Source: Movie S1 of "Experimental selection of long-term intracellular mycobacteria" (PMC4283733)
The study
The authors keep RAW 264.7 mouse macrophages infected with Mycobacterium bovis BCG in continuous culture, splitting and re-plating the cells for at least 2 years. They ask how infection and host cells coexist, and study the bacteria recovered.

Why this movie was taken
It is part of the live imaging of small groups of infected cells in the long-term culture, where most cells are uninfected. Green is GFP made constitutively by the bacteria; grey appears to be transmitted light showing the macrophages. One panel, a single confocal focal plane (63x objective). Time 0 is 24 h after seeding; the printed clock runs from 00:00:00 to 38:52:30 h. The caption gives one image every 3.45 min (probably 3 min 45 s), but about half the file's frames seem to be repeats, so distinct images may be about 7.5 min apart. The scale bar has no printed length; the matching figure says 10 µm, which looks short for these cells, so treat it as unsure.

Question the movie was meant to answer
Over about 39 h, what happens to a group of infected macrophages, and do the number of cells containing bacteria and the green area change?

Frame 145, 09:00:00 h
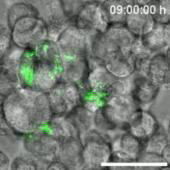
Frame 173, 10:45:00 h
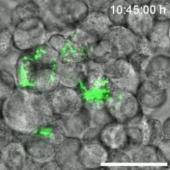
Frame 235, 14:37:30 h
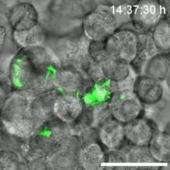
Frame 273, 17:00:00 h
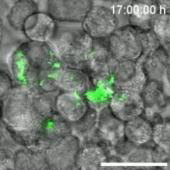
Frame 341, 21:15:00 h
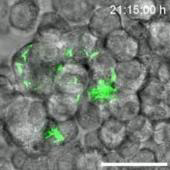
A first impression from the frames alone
Released BCG stay in one mass for about a day, then disperse into neighbours within a few hours. The mass is dense by 10:00-10:45 and dominates the site until about 31:00 despite close contact with several macrophages. Between 32:15 and 35:30 clumps separate into the rounded cell and the far-side cell as the mass shrinks. Professional phagocytes usually clear particles within hours, so the long hold and late release suggest a switch. The mass may be too large to ingest until it fragments, or one phagocyte may hold it and later share it. Outline and texture at 26:37 and 38:15 are compatible with a holding cell.

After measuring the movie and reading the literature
A bacterial clump holds, then breaks up late
At one place in one movie, bacteria left by a macrophage that appears to have died stay together as one clump for about 21 hours, with a little green appearing in a neighbouring cell, and then split into several smaller pieces over about two to four hours.

What cannot be tested comes first. This is one mass at one site in one movie, in a single focal plane, without markers for death, membranes or bacteria outside cells. The long hold with late break-up repeats in neither of the 2 other movies opened.

A heavily infected macrophage becomes dark-rimmed and blebbed at about 2-6 h, already holding 400-520 pixels of compact green. The mass leaves the plane at about 7-8 h and is back at similar size by 10 h. Death and release are therefore inferred; the bacteria may have stayed with the corpse.

The reader's pattern is there. One connected mass holds at least 90% of site green in 156 of 161 frames from 10 to 30 h and in 0 of 48 after 33 h. It breaks up at four thresholds, with half-size reached between 32.75 and 34.9 h. Other infected cells and image texture are steady then, so whole-field focus is not the cause; a local change of plane remains possible. A drop at 25:00 is a frame discontinuity.

Several measurements weaken the proposed switch. Green lies over the right-hand neighbour in 106 of 112 frames during the hold, against 2 of 24 before 10 h and 0 of 112 in each of four control boxes. That suggests early transfer, but the signal is weak and does not build up. A long compact hold also occurs in the lower infected cell (143 of 161 frames), which even split and rejoined at 23-25 h; the left cell, however, is scattered (9 of 161). So compactness is possible inside a cell, not the rule. An outline at 26-30 h suggests a holding cell, while at 10-24 h none is clear. About two thirds of site green is missing by 38 h.

The likeliest account, at about 55%, is stepwise efferocytosis of a corpse-bound clump, perhaps through an intermediate phagocyte. The source paper reports this mechanism, with death at 29:40 and efferocytosis at 42:20 in Fig. 2D. In Movie S2 the remains of that one death are looser and persist about 10-13 h. Mahamed et al. already describe mycobacteria staying clumped with the dead cell, and other macrophages internalising dead infected cells. What is left as new is the timing of a single event: a hold of about 21 h, then break-up. Whether corpse, holding cell or clump cohesion set that timing is untested.

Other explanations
1. One live phagocyte held the mass and later died or shared it (about 25%). For: rounded outline with a granular cap at 26-30 h; last remnant in a small dark-rimmed body at 33-36 h. A long compact hold inside a cell is possible: the lower cell's clump has share at least 0.9 in 143 of 161 frames at 10-30 h and 48 of 48 after 33 h. Against: that is 1 of 2 other infected cells; in the left cell it is 9 of 161. The lower clump also separated into two at about 23-25 h and rejoined. The mass at 10-24 h is angular with no clear cell outline, and no second blebbing is seen near 31 h.
2. A switch in phagocyte behaviour at about 31 h (under 5%). For: break-up is short next to the hold. Against: green was over the right-hand cell from 11 h; n = 1 cannot separate a switch from chance or loosening.
3. Local change of plane, or cells moving over the mass (about 15% as the whole cause). For: disappearance at 7 h, jump at 25 h, unaccounted loss of green. Against: other infected cells and texture are steady at 31-35 h while the pieces separate sideways. A purely local tilt is not excluded.
4. Bacteria already in several overlapping cells from 9 h. Not excluded without z-stacks.
5. Bleaching. Against: the lower clump keeps its area, 204 px at 30-32 h and 218 px at 36-38 h.

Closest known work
PMC5319838 (Mahamed 2017, opened in passages) is nearest. Same: bacteria do not burst out but stay as a clump with the dead host cell (92 dead cells, each imaged at least 10 h), and other macrophages later internalise dead infected cells. Differs: Mtb in human macrophages, and the clump grows; here area is flat. Left as new: the single timed sequence of a 21 h hold, then break-up into several pieces.
PMC4283733 (source, opened). Same: death in place, then efferocytosis by several cells. Differs: no hold time or break-up.
PMC4509513 (opened in passages). Same: multiple new macrophages phagocytose apoptotic infected ones. Differs: zebrafish granulomas; ESX-1 mutants including BCG give reduced granulomas.
PMC5047892 (opened in passages). Clumps of at least five rough M. abscessus are inside J774 macrophages by 3 h; no corpse-bound mass in what I read.
PMC5350509 (not opened; search entry only). Mtb in necrotic human macrophages.

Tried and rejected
Whole-field focus change as cause of the late break-up. A hold with no green in neighbours. The 25 h drop as start of dispersal (frame break). Threshold choice as source of the break-up, though the hour shifts by about 2 h. My first statement that the lower clump was always single: a wider box and a close view show it in two pieces at 23-25 h. My first statement that the right-hand cell was strictly empty before 10 h: 2 of 24 frames have some green. Mass balance did not close. Duplicate frames could not be tested, as only every second frame was decoded.

